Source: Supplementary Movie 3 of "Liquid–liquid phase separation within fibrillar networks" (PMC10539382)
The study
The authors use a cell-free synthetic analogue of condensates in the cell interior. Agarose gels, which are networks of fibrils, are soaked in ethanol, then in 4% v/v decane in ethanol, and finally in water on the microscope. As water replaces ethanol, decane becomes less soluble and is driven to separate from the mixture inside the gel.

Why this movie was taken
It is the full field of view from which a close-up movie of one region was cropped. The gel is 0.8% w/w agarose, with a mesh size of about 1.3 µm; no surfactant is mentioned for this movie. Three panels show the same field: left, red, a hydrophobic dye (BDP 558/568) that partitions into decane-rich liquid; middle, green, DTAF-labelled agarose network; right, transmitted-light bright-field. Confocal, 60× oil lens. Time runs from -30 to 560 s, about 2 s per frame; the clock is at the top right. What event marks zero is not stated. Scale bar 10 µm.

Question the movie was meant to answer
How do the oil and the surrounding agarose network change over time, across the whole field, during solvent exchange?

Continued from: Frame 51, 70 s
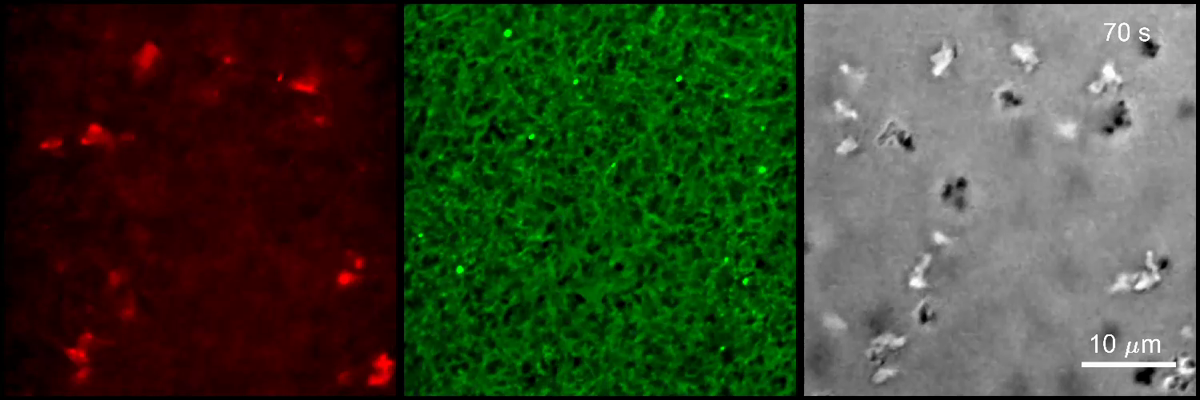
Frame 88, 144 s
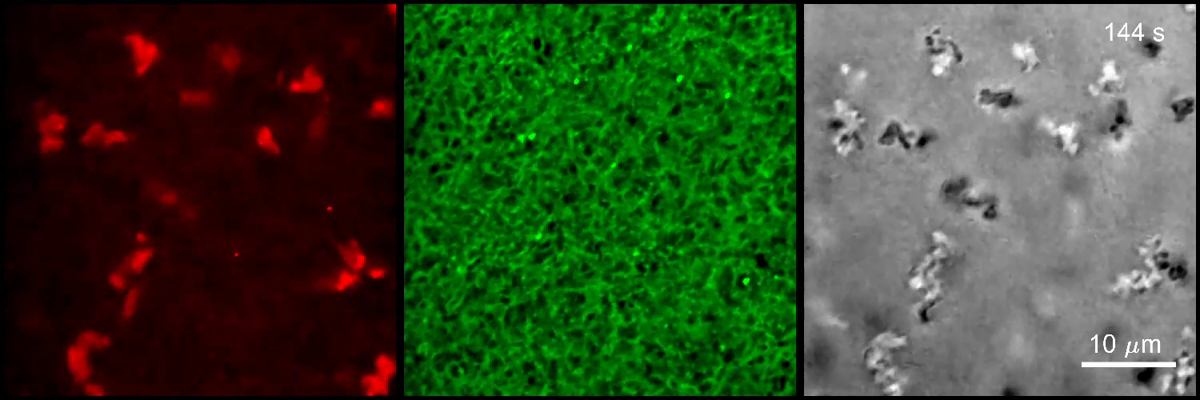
The oil is now advancing through the gel by sudden invasion of new pores, while the parts already filled mostly stay where they are. Dye-marked oil in this plane nearly doubles, from about 50 to 95 µm². The advances come one body at a time: a small body in the top centre roughly doubles by 76–82 s, its upper-right neighbour swells and sharpens near 100 s, the uppermost body grows dark arms over about 102–122 s, and the left-edge body spreads near 114 s. The mid-field body stays compact for about 50 s, dye appears beside it at 120 s, and by 132 s an arm has extended several micrometres, supporting the view that it is oil mostly outside the confocal plane.

Such stop-and-go growth suggests that oil pressure builds until a meniscus passes a narrow pore throat, as in Haines jumps in porous media (PMC5496895). New oil also appears at the right edge from 94 s, so nucleation may be continuing.

Pore-sized dark gaps now deepen in the agarose under several bodies, including the uppermost and mid-field ones, as oil arrives. Permeation is therefore joined by local fibril displacement, or by DTAF dimming in oil. The agarose elsewhere brightens, and darker surrounding liquid fits continued depletion.

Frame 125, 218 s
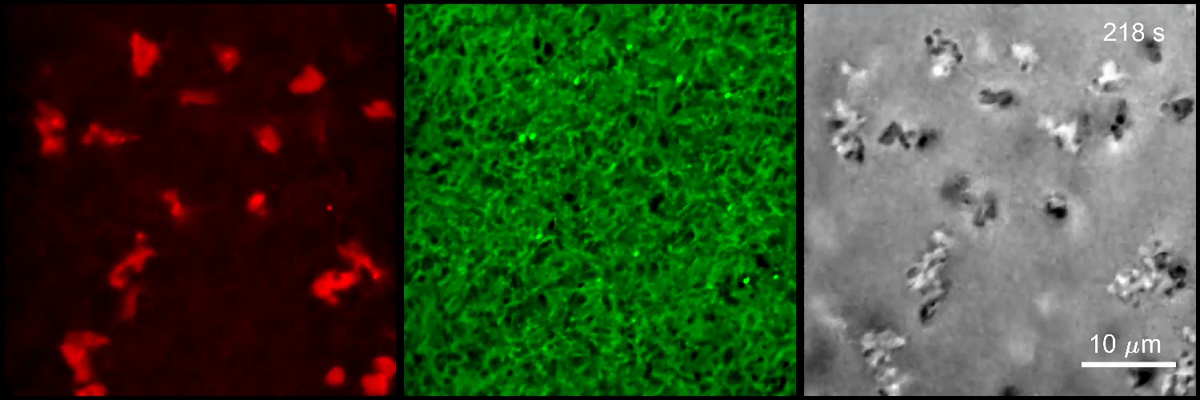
The gel is still producing new oil bodies in this plane while older ones invade further, so depletion has not yet shut growth down. A compact dye spot with a matching refractile body appears right of the mid-field body by 156 s, where neither was visible at 144 s. It swells to roughly 2 µm within about 12 s, then changes little, as if its local supply has run low or fibrils now confine it. A second dye-marked body rises beside the lower-right corner from about 152 s, where a refractile body already lay, so that oil has probably grown into the plane.

The lower-right body changes abruptly: after little change until 186 s, it pushes a broad lobe of about 7 µm² toward mid-field by 200 s, again consistent with oil crossing a pore throat. Dye now follows the mid-field body's arm, making it almost certainly oil. The lower-left and left-edge bodies add smaller lobes.

The agarose gaps follow the oil. Under the compact droplet, a natural pore that was there beforehand darkens and widens within seconds of the oil's arrival, and a crescent deepens under the new lower-right lobe as it forms. Local fibril displacement is likely, although DTAF dimming in oil is not excluded.

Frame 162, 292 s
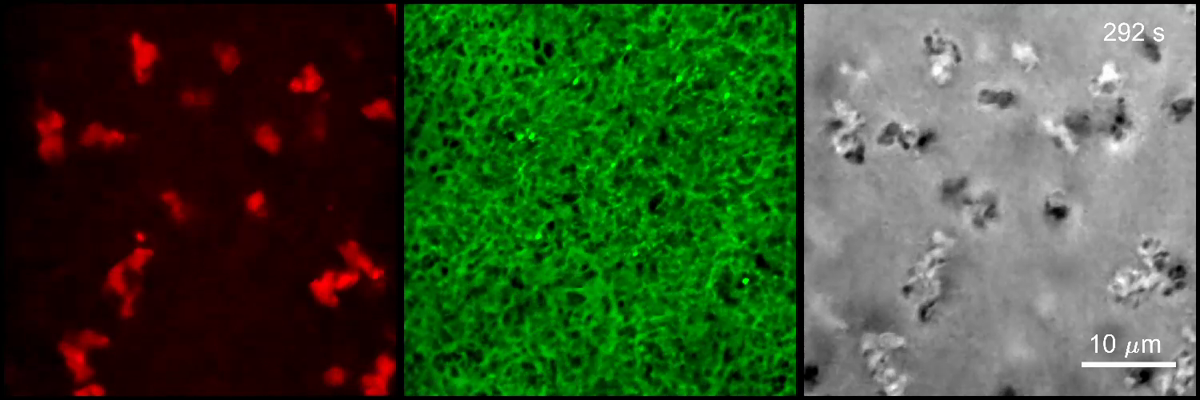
The oil now advances more slowly but has not stopped: total dye-marked area creeps from about 117 to 125 µm², and two bodies still jump. At 248 s the body right of the top centre gains a dark, hazy arm within about 2 s; it has no dye, so it lies mostly outside the confocal plane. At 258–262 s the lower-gel chain pushes out a small dark lobe, with dye filling the same spot and linking its parts. Because dye and refraction change together and only there, this is new flow rather than a focus shift. A dark body also enters at the lower-left edge. Most other bodies keep their lobed outlines and the surrounding dye stays low, as expected if little dissolved decane is left and menisci wait at narrow throats. The bodies still do not round up, so the mesh is holding them far from their lowest surface energy.

The agarose gaps persist and match oil. One lies under the compact droplet, and a crescent under the lower-right lobe stays some 3 µm long without clearly widening. Agarose under oil averages about three quarters of that outside, but many lobes lack clear gaps. Oil therefore probably displaces some fibrils locally while permeation still dominates; DTAF dimming in oil remains possible.

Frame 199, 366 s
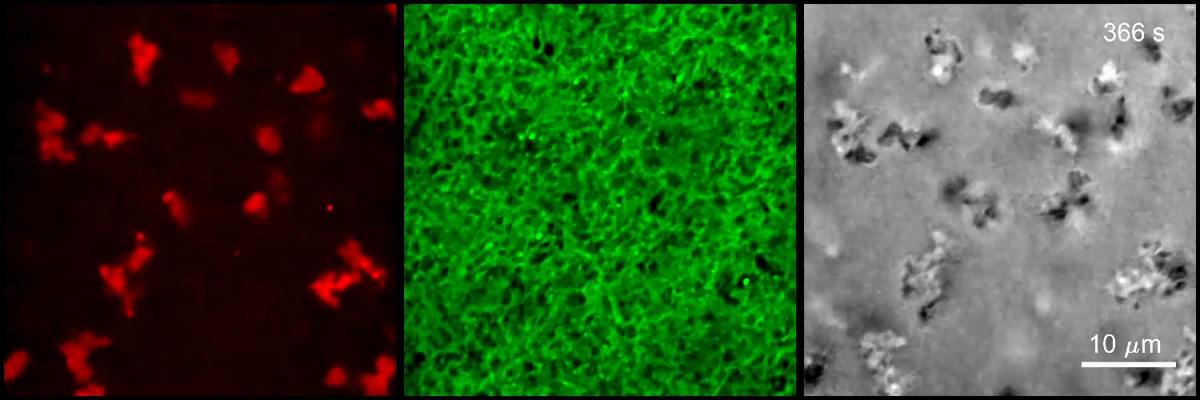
The oil keeps advancing in bursts. The compact droplet right of mid-field, unchanged since about 170 s, pushes out an upper arm at 310–312 s, each step taking only about 2 s, then adds a second arm at 324–330 s and becomes a branched body. Other bodies jump too: the lower-gel chain gains dye on its outer side near 346 s, and the left-edge body pushes out a lower lobe at 350–352 s. A long pause followed by a sudden advance fits oil pressure building until a meniscus breaks through a pore throat. It also shows that these bodies still had oil to move, whether from residual dissolved decane, smaller bodies dissolving nearby, or other parts of the same body.

The droplet's agarose gap persists beneath the original part. The upper arm instead lies over a spot where the agarose was already sparse and hardly changes when oil arrives, so displacement and permeation can occur in one body. The arm's dye is faint, so much of it may lie outside the confocal plane.

Oil also enters the plane at the lower-left edge from about 330 s and enlarges. A tiny fixed dye spot right of the branched body dims near 306 s and brightens again, so it is not new oil from the burst.

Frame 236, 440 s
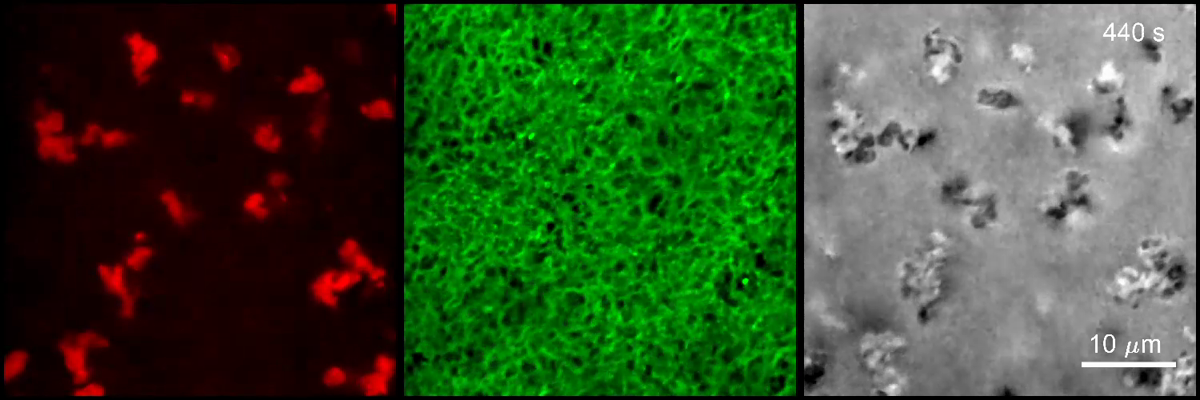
The oil is still jumping between pauses. At 386 s a dark lobe appears within about 2 s between the left-edge body and the arch beside it, and faint dye then bridges the two, so bodies that had grown separately nearly touch or join. At 390–392 s the body right of the top centre gains a hazy dark lobe without new dye, so that advance is mostly outside the confocal plane. Each event covers about 2 µm², a pore or two. After about 394 s most outlines stay as they are, and dye-marked oil levels off near 140 µm². The branched body right of mid-field keeps its lobes, and dye in its upper lobe is somewhat clearer by 440 s, more likely from a small focus change than from new invasion.

The tiny fixed dye spot right of that body fades and brightens at one place, strong at 414 s and weak at 438 s. That is better explained by a small spot wobbling in and out of focus than by oil dissolving.

The agarose gaps under the compact droplet and at the lower-right body persist without widening or refilling, despite fluctuating fine texture. That fits a standoff between oil and network, but cannot show whether fibrils are bent elastically or permanently rearranged.

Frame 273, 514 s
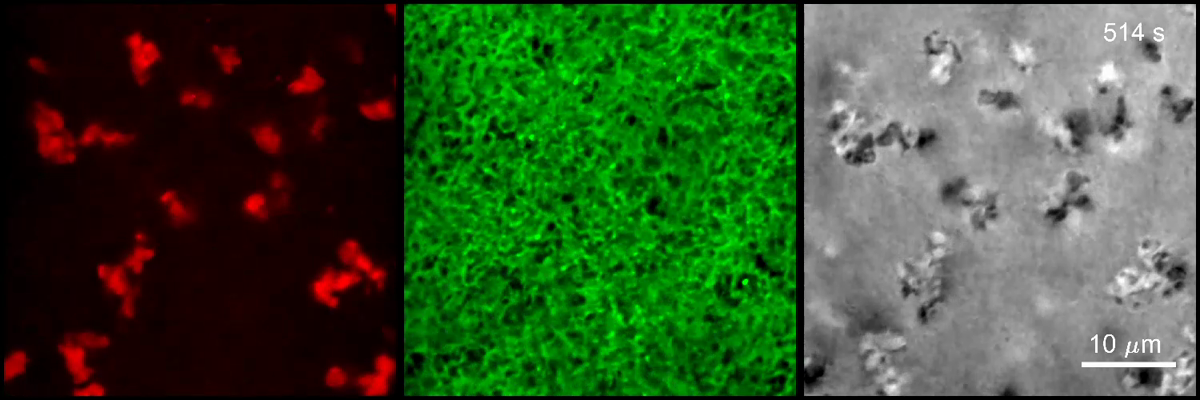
The oil and the agarose are nearly locked against each other, yet two small jumps still occur close together. At 494 s the upper part of the left-edge body darkens into a new lobe within about 2 s. At 496–498 s a hazy body at the upper left stretches from a dot into a short rod, and dye fills a matching rod of about 2 µm² within 4 s and stays. Bright-field and dye change together there, so oil has probably advanced into the plane; a slow focus drift would not act so abruptly at one place. Most other menisci stay put, probably pinned at pore throats with too little remaining decane to drive them on.

By 514 s dye outlines fluctuate at several other bodies, including the lower-gel chain and mid-field body, with little bright-field change, and the fine agarose texture changes too. That favours a small focus shift there over widespread invasion.

The agarose gaps beside the compact droplet and at the lower-right body neither close nor clearly widen, so the displaced network has not recoiled. That is expected while oil still holds the space, and so does not distinguish elastic bending from permanent rearrangement.

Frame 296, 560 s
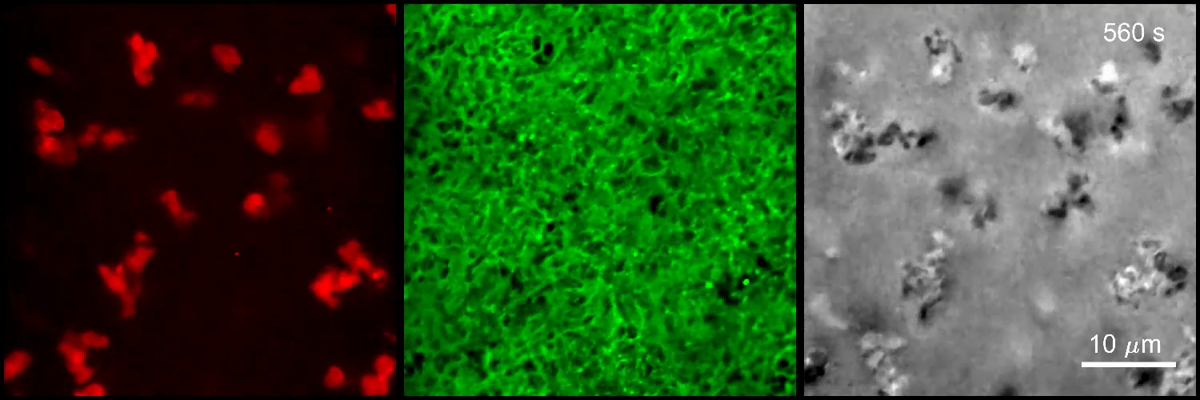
The oil stays pinned in the agarose to the end of the movie, with no further jump in this plane over the last 45 s or so. The refractile bodies keep their ragged layout, dye-marked oil stays near 140 µm², and the dye at the mid-field and branched bodies changes outline without advancing, as expected from slight focus drift. Surface tension has not rounded the oil up against the mesh. Earlier pauses at single bodies lasted longer than this, so the quiet does not prove arrest.

A tiny dye spot right of the branched body is bright at 522–534 s, almost gone at 546 s and back by 558 s, always in the same place. It is therefore flickering in and out of view rather than growing or dissolving.

The agarose gaps at the compact droplet and lower-right body persist, the latter only fluctuating in outline. The cluster of dark pores under the uppermost oil body also remains, apparently crossed by strands. Oil there may fill enlarged pores without clearing all the fibrils, so permeation and local displacement probably coexist.

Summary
The gel mimics condensates forming within intracellular fibres: as water replaces ethanol, decane should become insoluble and separate inside an elastic agarose mesh. From −30 s, dye in the pore liquid reshuffles every 2 s through a stationary network, perhaps as solvents mix or as oil too small to resolve. The first lasting refractile body appears at −16 s and others by −8 s; they grow in place while the optical haze clears by 0 s. From 4 s the diffuse dye falls, to about half by 28 s and under a fifth by 560 s, while BDP gathers in the bodies, consistent with depletion. Oil then spreads as ragged, branching bodies by local jumps of a few square micrometres, many within 2–4 s, separated by long pauses; examples come at 100, 190–200, 248, 312, 352, 386 and 494–498 s. Dye-marked oil in this plane rises from about 50 µm² at 70 s to 125 µm² at 292 s and levels off near 140 µm² from about 440 s. The mesh prevents rounding and mostly keeps its layout, but pore-sized gaps deepen where some oil arrives.

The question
The movie answers this partly. The oil's course is clear: diffuse dye at −30 s, first bodies from −16 s, branched bodies by 70–144 s, slowing bursts to 498 s, and pinned shapes at 560 s. The agarose responds locally. Its signal under oil falls from about 95% of that outside at 70 s to 83% at 144 s and 75% at 292 s, and very dark pixels reach 17% there against 2% elsewhere; before oil formed, the same places were nearly ordinary. Some gaps begin as natural pores and widen when oil enters, while many lobes have none. Permeation therefore probably dominates, with local displacement as well. One plane, focus drift and possible DTAF dimming in oil leave unsettled whether fibrils bend or break. The study's continuation of this field, after 560 s, shows lobed bodies giving way to round droplets in smooth agarose holes by about 2160 s, so pinning is a stage. Oil is not removed here; in the dissolution movie of a softer 0.3% gel the hole remains after the droplet has gone.

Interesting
1. The compact droplet right of mid-field reaches about 4 µm² by 168 s, waits some 140 s, then branches at 312 s. Other bodies jump too, including a near-bridge between two left-hand bodies at 386 s. In porous media a meniscus held at a throat jumps when it passes into a wider pore (Haines jumps, PMC5496895). I am confident of the bursts, less of their cause; fast three-dimensional imaging across mesh sizes could test it and show whether each jump drains other lobes.

2. Early dye-capturing agarose specks mostly do not become oil bodies: the lower-left one holds dye at 6 s but has none at 218 s. Yet the lower-right body, the first to show lasting dye, sits exactly on a DTAF-bright speck. Sticky sites may therefore be neither necessary nor sufficient for nucleation. My confidence is low, because focus depth changes. Seeding defined aggregates and mapping where oil starts would test this.

3. The agarose signal rises about 1.8-fold by 560 s, mostly after oil appears, without measurable in-plane shrinkage. DTAF, a fluorescein derivative whose emission depends on its protonation state (PMC10934543), may be reporting water entry; contraction in depth, focus or display scaling could contribute. This is a low-confidence guess. An oil-free exchange, measured with a solvent-insensitive label and fixed scaling, would separate these.

